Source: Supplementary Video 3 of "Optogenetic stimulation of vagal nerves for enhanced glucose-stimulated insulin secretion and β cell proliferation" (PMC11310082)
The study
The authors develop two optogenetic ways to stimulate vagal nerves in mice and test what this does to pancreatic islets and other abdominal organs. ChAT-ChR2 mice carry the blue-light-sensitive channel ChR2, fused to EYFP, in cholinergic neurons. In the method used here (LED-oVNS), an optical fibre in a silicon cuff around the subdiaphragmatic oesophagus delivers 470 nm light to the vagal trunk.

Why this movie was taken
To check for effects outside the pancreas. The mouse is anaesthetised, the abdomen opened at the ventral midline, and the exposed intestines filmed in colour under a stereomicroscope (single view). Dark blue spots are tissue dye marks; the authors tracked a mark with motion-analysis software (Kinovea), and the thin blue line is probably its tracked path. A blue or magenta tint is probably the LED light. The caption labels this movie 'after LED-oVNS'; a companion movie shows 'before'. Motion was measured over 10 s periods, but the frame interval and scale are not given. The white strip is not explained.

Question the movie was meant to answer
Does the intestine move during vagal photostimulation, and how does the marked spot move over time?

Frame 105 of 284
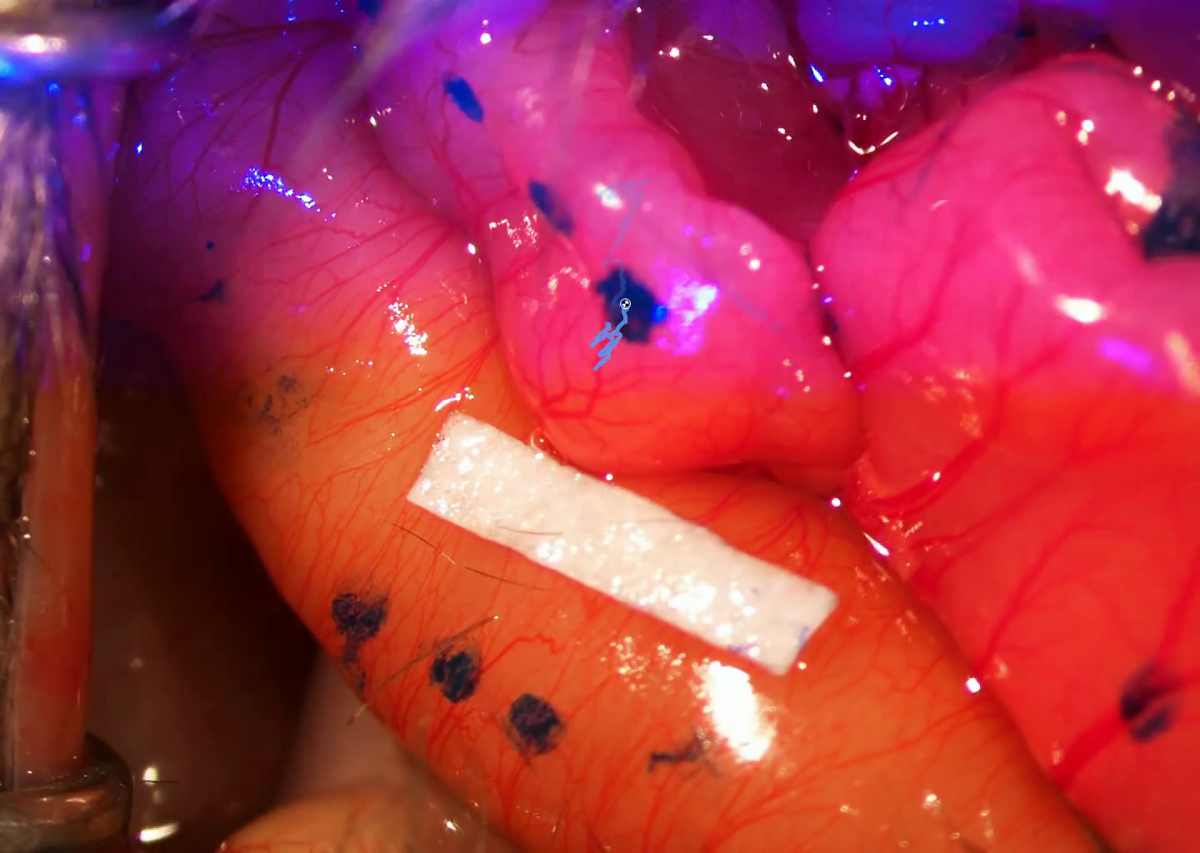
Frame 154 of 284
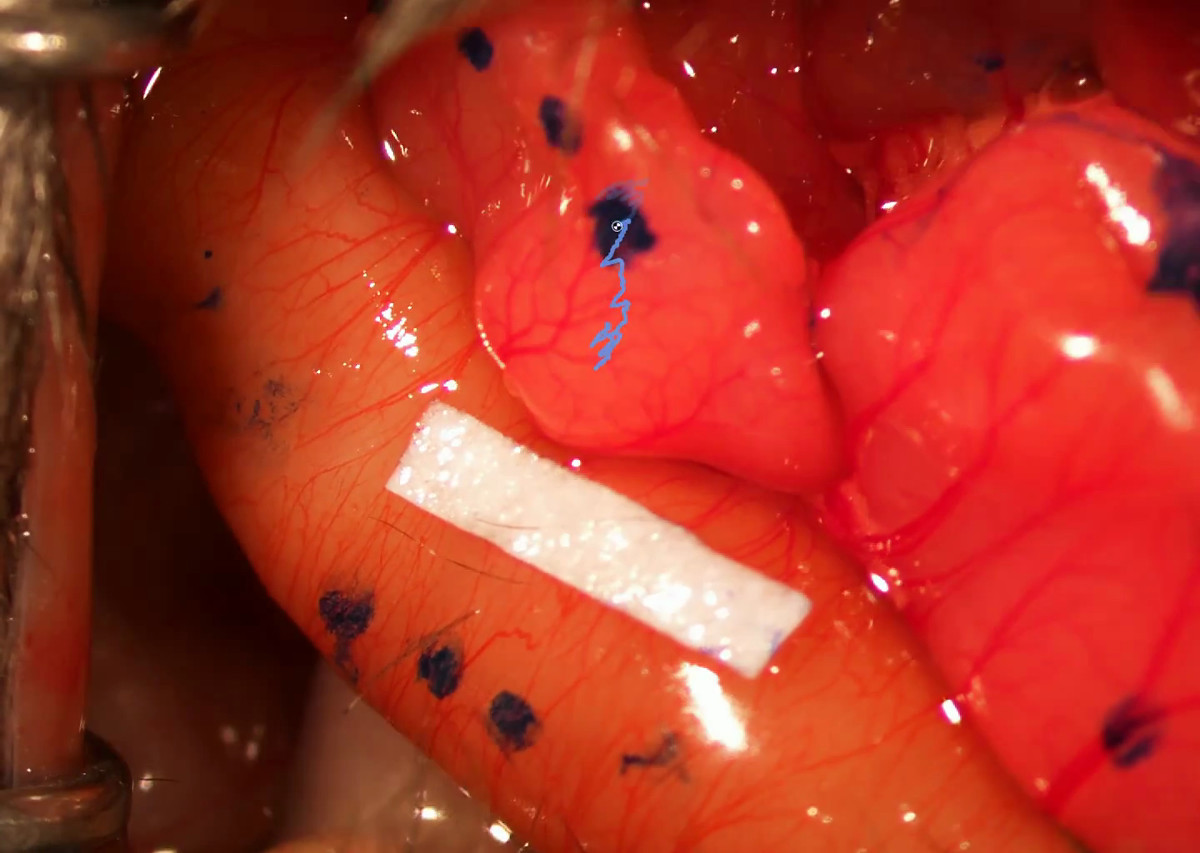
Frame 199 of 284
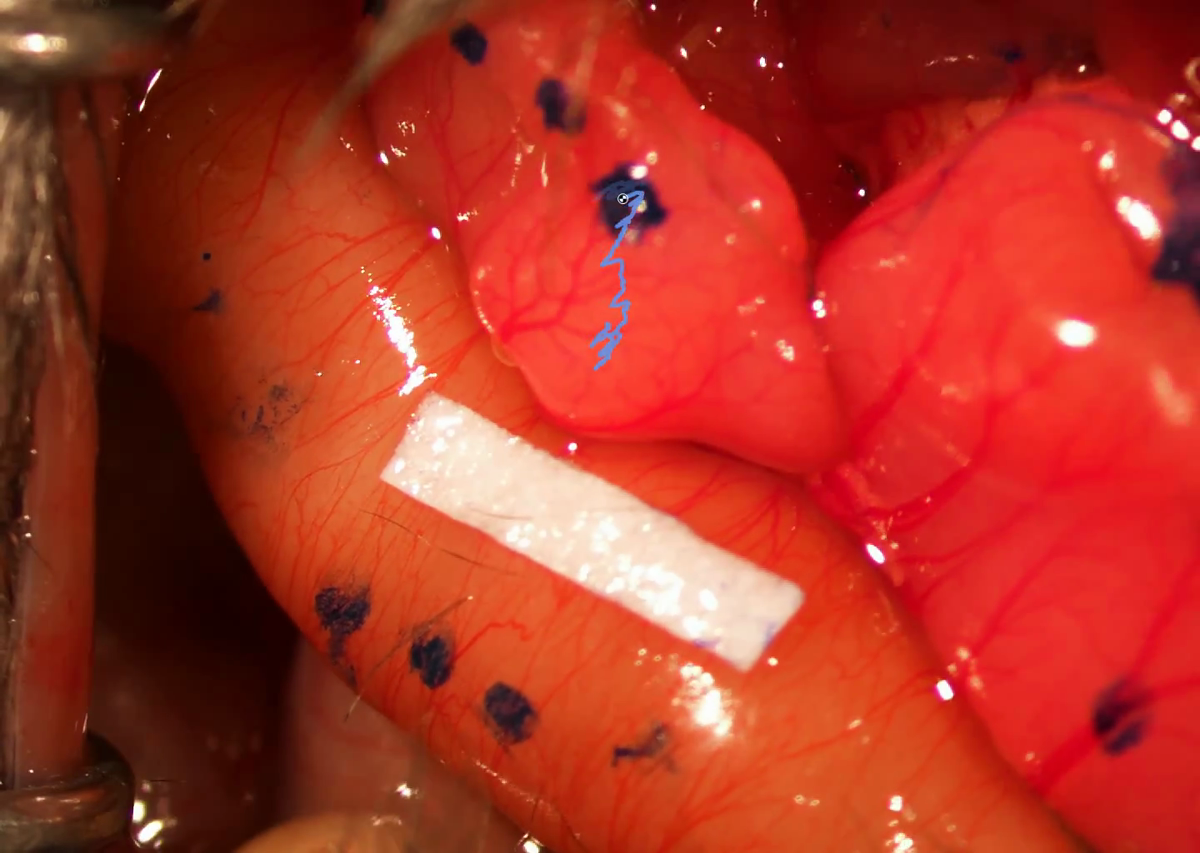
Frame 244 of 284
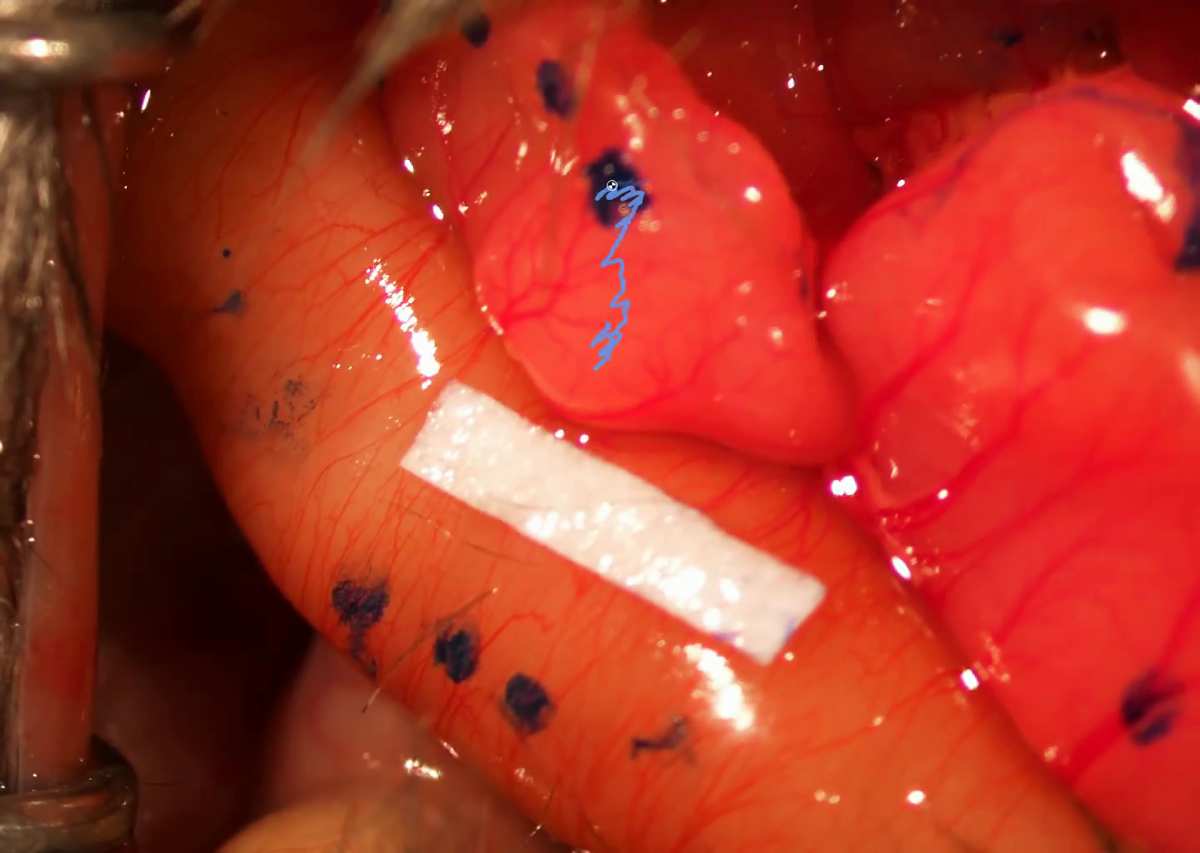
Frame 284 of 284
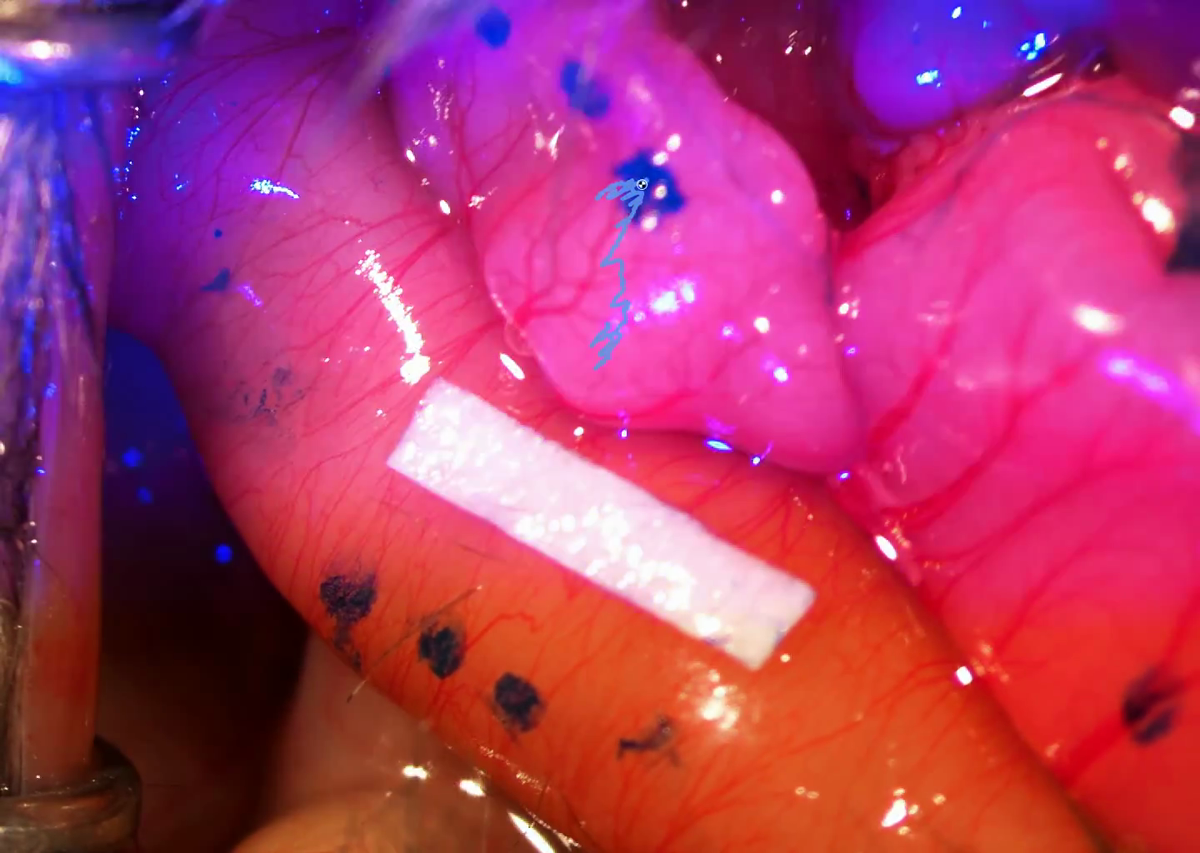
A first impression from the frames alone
The wide loop seems to shorten while the rigid strip on it keeps its length, so it may not be a passive passenger. In the contact sheets the outer marks of the row stay about equally far apart to around frame 73. By about frame 98 they are visibly closer, and later they sit roughly 10-15% closer, staying so to the end. The strip lies roughly parallel to this row and changes apparent length by only about 1-2%. Tilt, zoom or camera change would foreshorten a parallel, inextensible strip by a similar fraction, so true longitudinal shortening of the wall becomes more likely. This weakens the notes' reading of passive carriage. Longitudinal muscle driven by myenteric excitatory neurons is a candidate, but spontaneous tone would look the same. Curvature could still differ between strip and marks, because they lie on different parts of the wall.

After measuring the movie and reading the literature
Gut wall shortens lengthwise during light pulses
In the one film taken during blue light pulses, the wall of a wide gut loop shortened lengthwise by about 13% and slid past a paper strip that kept its length, but whether the light caused it is untested.

Untested first: there is one LED-on gut movie, no LED movie of a mouse without ChR2, no nerve cut or drug, and no 3D view. Light as the cause, the nerve route and muscle activity are therefore inferences.

What is seen, in 1 of 1 LED-on movies: the row of dye marks on the wide loop shortens 14% (231.7 to 198.7 px) while the outline of the paper strip changes 1%. The ratio peaks at frame 40, after the first flash at 24-25, leaves its baseline at 72 and is half-way down at 101. All four segments along the row shorten.

Wall or view? In a frame fixed to the strip, 13 of 13 wall points on the left and both points beyond the right end move toward the strip; spacing along the strip falls 13%. Tilt or zoom would not make wall slide past the strip's ends. Three measurements go the other way. Near the edge, spacing across the strip also falls 11%, though a central column stays unchanged. Twenty outer points shrink about 10% in both directions. A fit to points classed as on the strip gives 5-8% shortening, in conflict with its outline. So part of the mark change, especially the 20% between the first two marks, is foreshortening; about 13% is my estimate of wall shortening.

During light, two adjacent pieces also change length in opposition (r = -0.62), and 2 of 3 neighbouring pairs are near-opposed by fitted phase. Simple dragging by the next loop would not readily do this, and it resembles the pendular domains known from gut video mapping. I do not claim that light amplifies an existing rhythm: the 'before' movie gives r = 0.00 for the same pieces, the periods scatter, and under two cycles are available.

Controls: the ratio spans 2.5% in the 'before LED' movie against 15.3% here, but this movie starts just above that range. In the NIR pair, mark distances span 1-5% with no sustained fall; strip ratio failed there. Sustained shortening is thus absent in 3 of 3 other movies, each about 10 s, which does not exclude a chance spontaneous contraction.

Every flash tints the exposed gut, and the paper shows YFP-positive ganglia in the gut wall, so direct enteric activation competes with the vagal route.

The paper plots only the path of one mark on another loop (Extended Data Fig. 4b); the passages I read say nothing of wall length. This is an unreported measurement of a familiar behaviour. Its use is methodological: mark pairs beside an inextensible strip separate wall shortening from loop carriage. Seconds are inferred from flash spacing and the stated 5 Hz.

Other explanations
1. Tilt, zoom or camera. For: outer wall shrinks both ways, strip-point fit -5 to -8%, strip turns ~5 degrees. Against: strip outline -1%, wall slides past strip ends. ~8% as main cause; certainly contributes at the edge and to the 20% change of m1-m2.
2. Passive compression, dragging or unloading by the neighbouring loop, whose mark moves up over the same frames. Against: opposed length changes between adjacent pieces. ~15%; not excluded for the sustained part.
3. Spontaneous contraction coinciding with light. For: n = 1, no matched control, loop starts slightly long, ongoing small length changes in the 'before' movie (m1-m3 varies 219.6-231.4 px). Against: no sustained shortening in 3 of 3 other movies, each only ~10 s. ~30%.
4. Tracking or flash artefact. Against: marks >0.97, outline and vessels agree on the row. <2%.
5. Direct enteric stimulation by stray blue light versus vagal axons: undecided.

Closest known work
Nearest: PMC5900429 (opened), review of gut video mapping: longitudinal strain from vascular landmarks, pendular domains that can be 180 degrees out of phase, also in anaesthetised pig ileum in situ, altered by remifentanil; warns that surface curvature distorts strain. Same: local, opposed longitudinal strain. Left as new: only the measurement of sustained shortening in a mouse loop during optogenetic cholinergic stimulation.
PMC3991651 (opened): rat duodenum ex vivo, pendular contraction in several domains.
PMC10703907 (opened): mouse small intestine ex vivo, longitudinal movement ~0.7 Hz, faster than the ~0.28 Hz inferred here, so the rhythm match is loose.
PMC7878862 (opened by word search): optogenetic cholinergic stimulation for insulin; no match for motility, intestine or contraction.
PMC8039938 (not opened; abstract): direct ChR2 stimulation of stomach smooth muscle.
Cholinergic excitation of gut longitudinal muscle is established knowledge.

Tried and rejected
- Claim that light amplifies a pre-existing opposed rhythm of unchanged period: withdrawn as a finding. Before light, m1-m2 vs m2-m3 r = 0.00; only 1 of 3 neighbouring pairs is near-opposed by fitted phase; the 105-frame fit explains 28-62% of the residual; single-segment best periods scatter over 96-132 frames before and 82-112 during. The m2-m3 share does swing at ~108 frames before and ~105 during (SD 0.37 and 1.06 points). Apparent strip length also varies near 108 frames (0.4%, main), so a small common view component exists.
- Strip-corner templates: correlation down to 0.60 (main), failed in NIR movies; replaced by segmentation in the LED pair only.
- Whole-patch affine fits: mix shortening with foreshortening. Local mark stretches: noisy, dash mark changed shape ~1.5x.
- Not run: strip-frame vessel analysis of the 'before' movie; strip ratio in NIR movies; locking to single flashes; direction of travel.

